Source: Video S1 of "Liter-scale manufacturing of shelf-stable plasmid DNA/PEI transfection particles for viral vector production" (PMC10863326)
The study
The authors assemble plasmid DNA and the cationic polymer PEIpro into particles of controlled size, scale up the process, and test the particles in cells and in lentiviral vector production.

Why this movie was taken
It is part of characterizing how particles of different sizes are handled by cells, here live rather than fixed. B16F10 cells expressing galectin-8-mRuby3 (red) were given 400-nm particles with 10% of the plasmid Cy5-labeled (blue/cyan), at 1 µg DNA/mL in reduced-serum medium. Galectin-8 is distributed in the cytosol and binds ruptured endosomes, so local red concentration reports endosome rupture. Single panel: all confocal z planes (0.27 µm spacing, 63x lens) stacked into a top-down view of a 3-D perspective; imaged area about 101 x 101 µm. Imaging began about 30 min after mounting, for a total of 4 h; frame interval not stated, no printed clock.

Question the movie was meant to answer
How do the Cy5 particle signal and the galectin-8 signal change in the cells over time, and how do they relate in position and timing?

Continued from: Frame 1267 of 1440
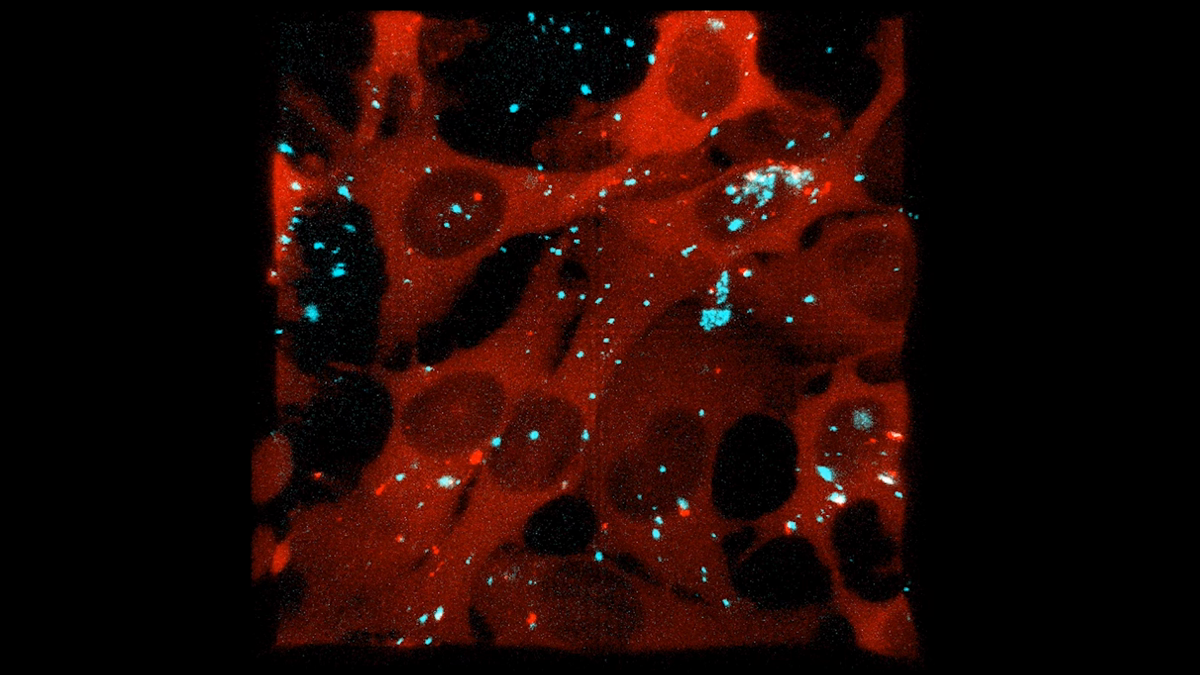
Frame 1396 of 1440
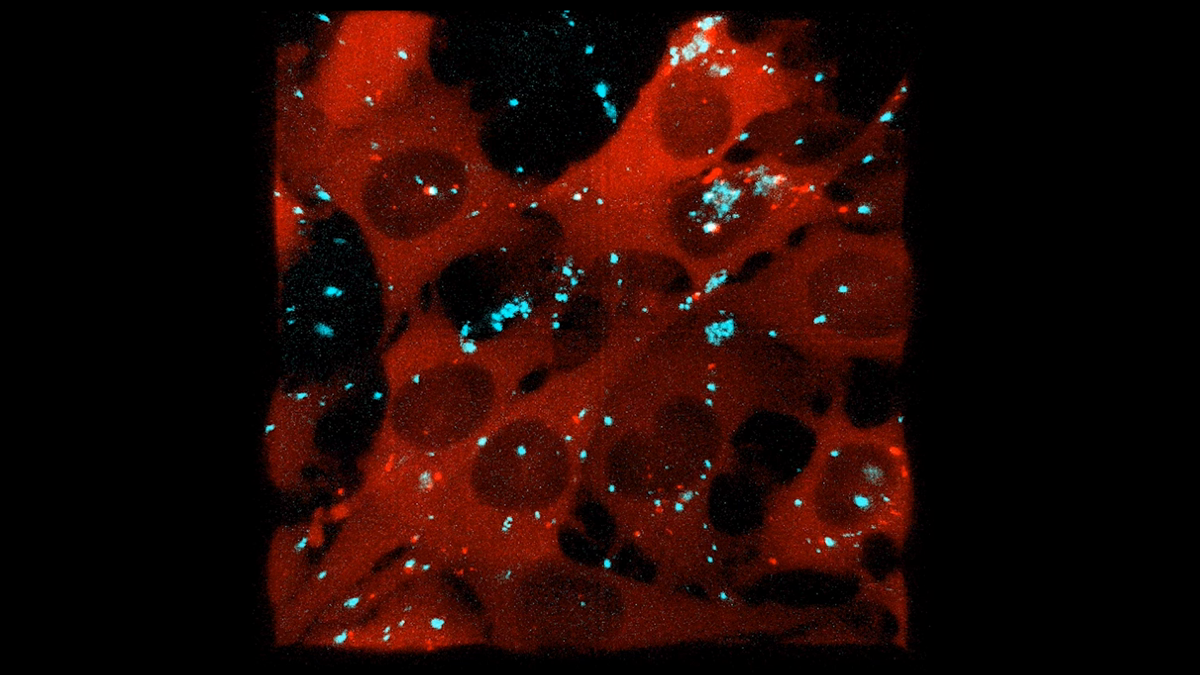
Particles still tear endosomes late in the movie, and one changes an earlier reading. Over the left-hand cell's nucleus, a compact Cy5-DNA particle turns whitish midway, then has a galectin-8 patch at its side. It is probably the late arrival I placed on the surface, so it was internalized, or became so. At the lower end of the upper cell's aggregate, another Cy5-only particle turns white and stays galectin-marked, extending piecemeal uptake and rupture.

Below the two adjoining nuclei, the recently ruptured cargo becomes pale and grainy, as expected for loosening. The cap beside the large nucleus breaks into small galectin-8 puncta around paler Cy5. The lower-right cell's Cy5 cloud stays local.

The compact aggregate's upper piece pulls away; the rest remains unmarked. The top cell collects pale clumps at its margin, without distinct galectin-8 patches. A chain of aggregates lands abruptly in the gap left of centre as cells spread into it, so supply continues alongside rupture.

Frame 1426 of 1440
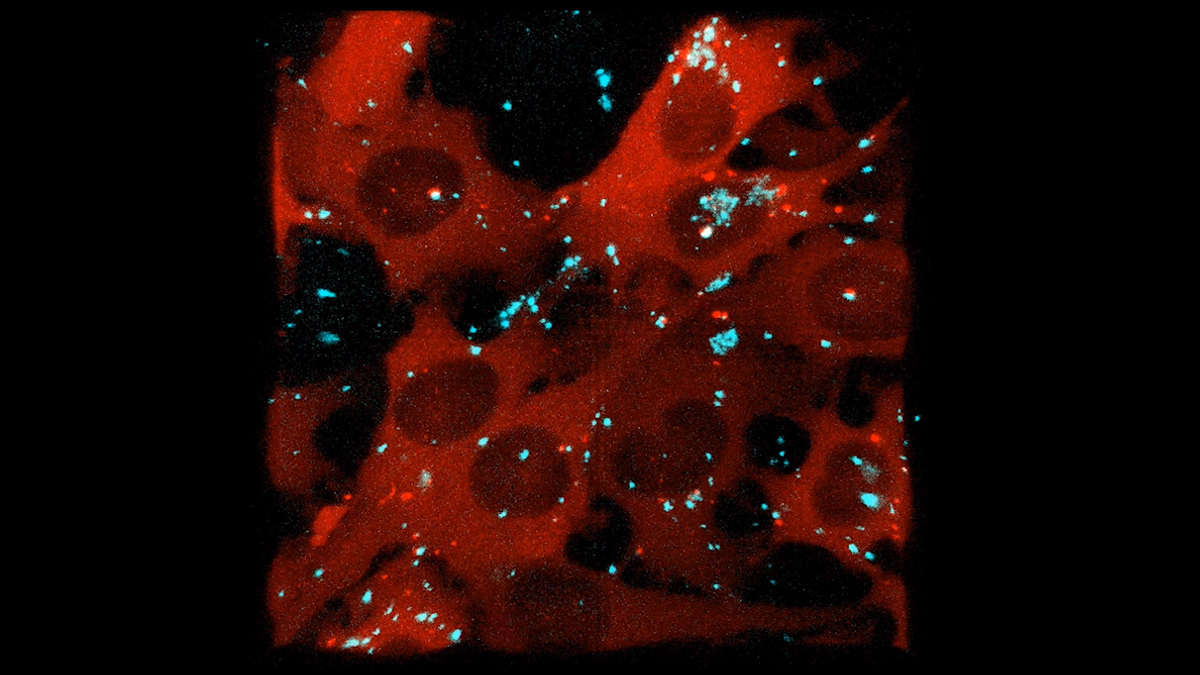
Endosome rupture recurs in the right-hand cell near the end of the movie, long after that cell lost its earlier galectin-8 patch. The Cy5-DNA particle over its nucleus, Cy5-only at first, whitens and then gains an adjoining galectin-8 spot, so it is internalized and its endosome probably tore only now.

Uptake around the compact aggregate also looks clearer. An elongated galectin-8 patch appears between its two separated pieces, mostly without Cy5, and persists as it shrinks. It probably marks torn membrane from a nearby endosome, though its cargo cannot be identified. Small galectin-marked particles also move away from the upper piece with their label, while both large pieces stay unmarked.

The newly landed chain of aggregates is drawn into a thinner, frayed string as the neighbouring cells shift, without galectin-8. It is probably stuck to their surfaces and pulled apart. Below the two adjoining nuclei, galectin-8 lies farther from the pale cargo, and the lower-right cell's Cy5 cloud stays local, so neither shows nuclear filling.

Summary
B16F10 cells collect DNA/PEI particles that settle from the medium, internalize some, and suffer repeated, unsynchronized endosome rupture. Times assume the 1440 frames span 4 h evenly; they hold 91 distinct stacks, one every 2.6 min or so. At the start, galectin-8 is diffuse and Cy5-DNA sparse. The first galectin-8 focus appears at frame 130 (about 22 min), in a cell already carrying particles. Rupture reaches further cells by frame 382 (about 64 min) and continues to the end, while new particles keep landing. Galectin-8 foci near Cy5 rise from none before frame 130 to roughly 7 by frame 508 and 20 by frame 889, then stay mostly between 17 and 29.

At many sites, galectin-8 overlaps compact Cy5, making it whitish, then forms a patch beside it, probably as exposed membrane separates from cargo. Patches later fragment, persist or fade, consistent with uneven clearance; in other systems galectin-8 at torn endosomes drives autophagy (PMC9342788). Some cargo turns pale and grainy, first beside the first damaged cell's nucleus (frames 160–493) and most clearly at lower right (1063–1267), but no nucleus visibly fills with Cy5. Large aggregates stay mostly unmarked, are pulled apart by moving cells, and gain galectin-8 mainly at edges and small pieces. Cells with torn endosomes keep crawling. A particle-bearing cell without galectin-8 foci rounds, divides (frames 604–715) and rebuilds its nuclei; one daughter later suffers several ruptures.

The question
Cy5 particles increase on and in the cells, and galectin-8 changes from diffuse to many local patches. Galectin-8 appears after Cy5 arrival, at or beside particles, with delays varying from particle to particle: about 18 min for one in the first damaged cell, probably about 40 min for one over the left-hand nucleus. The two signals then often separate. Frames 82–160 show first recruitment, 889–1063 the sequence of overlap, separation and loosening, and 1267–1426 continuing new ruptures.

The movie answers the question clearly for order and local association, but partly for mechanism. The stacked view cannot separate surface from internal particles until galectin-8 appears, and projected overlap is not molecular contact. A single optical section of the same cells shows nuclei largely free of compact Cy5 at mid-height, so most particles over nuclei probably lie above or below them. Typical lags, the fraction of particles causing rupture, and plasmid release or nuclear entry remain undetermined.

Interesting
1. Cargo loosening follows rupture at several sites, but neighbouring sites in the lower-right cell behave differently (frames 1063–1141), and its Cy5 cloud dims without widening (1063–1267). Membrane tearing may permit decompaction without guaranteeing it. I am moderately sure of the sequence, less of the cause, since depth and breakup contribute. Separately labelled PEI and DNA, with single-particle 3-D tracking, would test it.

2. One cell divides during delivery (frames 604–889), with Cy5 particles along the cleft and bridge. Elsewhere, transfected plasmid enters nuclei as the envelope reforms at telophase (PMC8776997), so division after rupture could matter more than rupture alone. I am confident of the division; this movie shows no nuclear entry, and these particles carried no galectin-8. Following ruptured cells through mitosis to transgene expression would test it.

3. Large aggregates resist rupture as a whole but acquire galectin-8 at edges and fragments (frames 445–1426). Cell traction may break them into pieces small enough to engulf. I am confident about the fragmentation, moderately about piecemeal uptake. A membrane-impermeant quencher, plus actin or myosin inhibition, would test it.

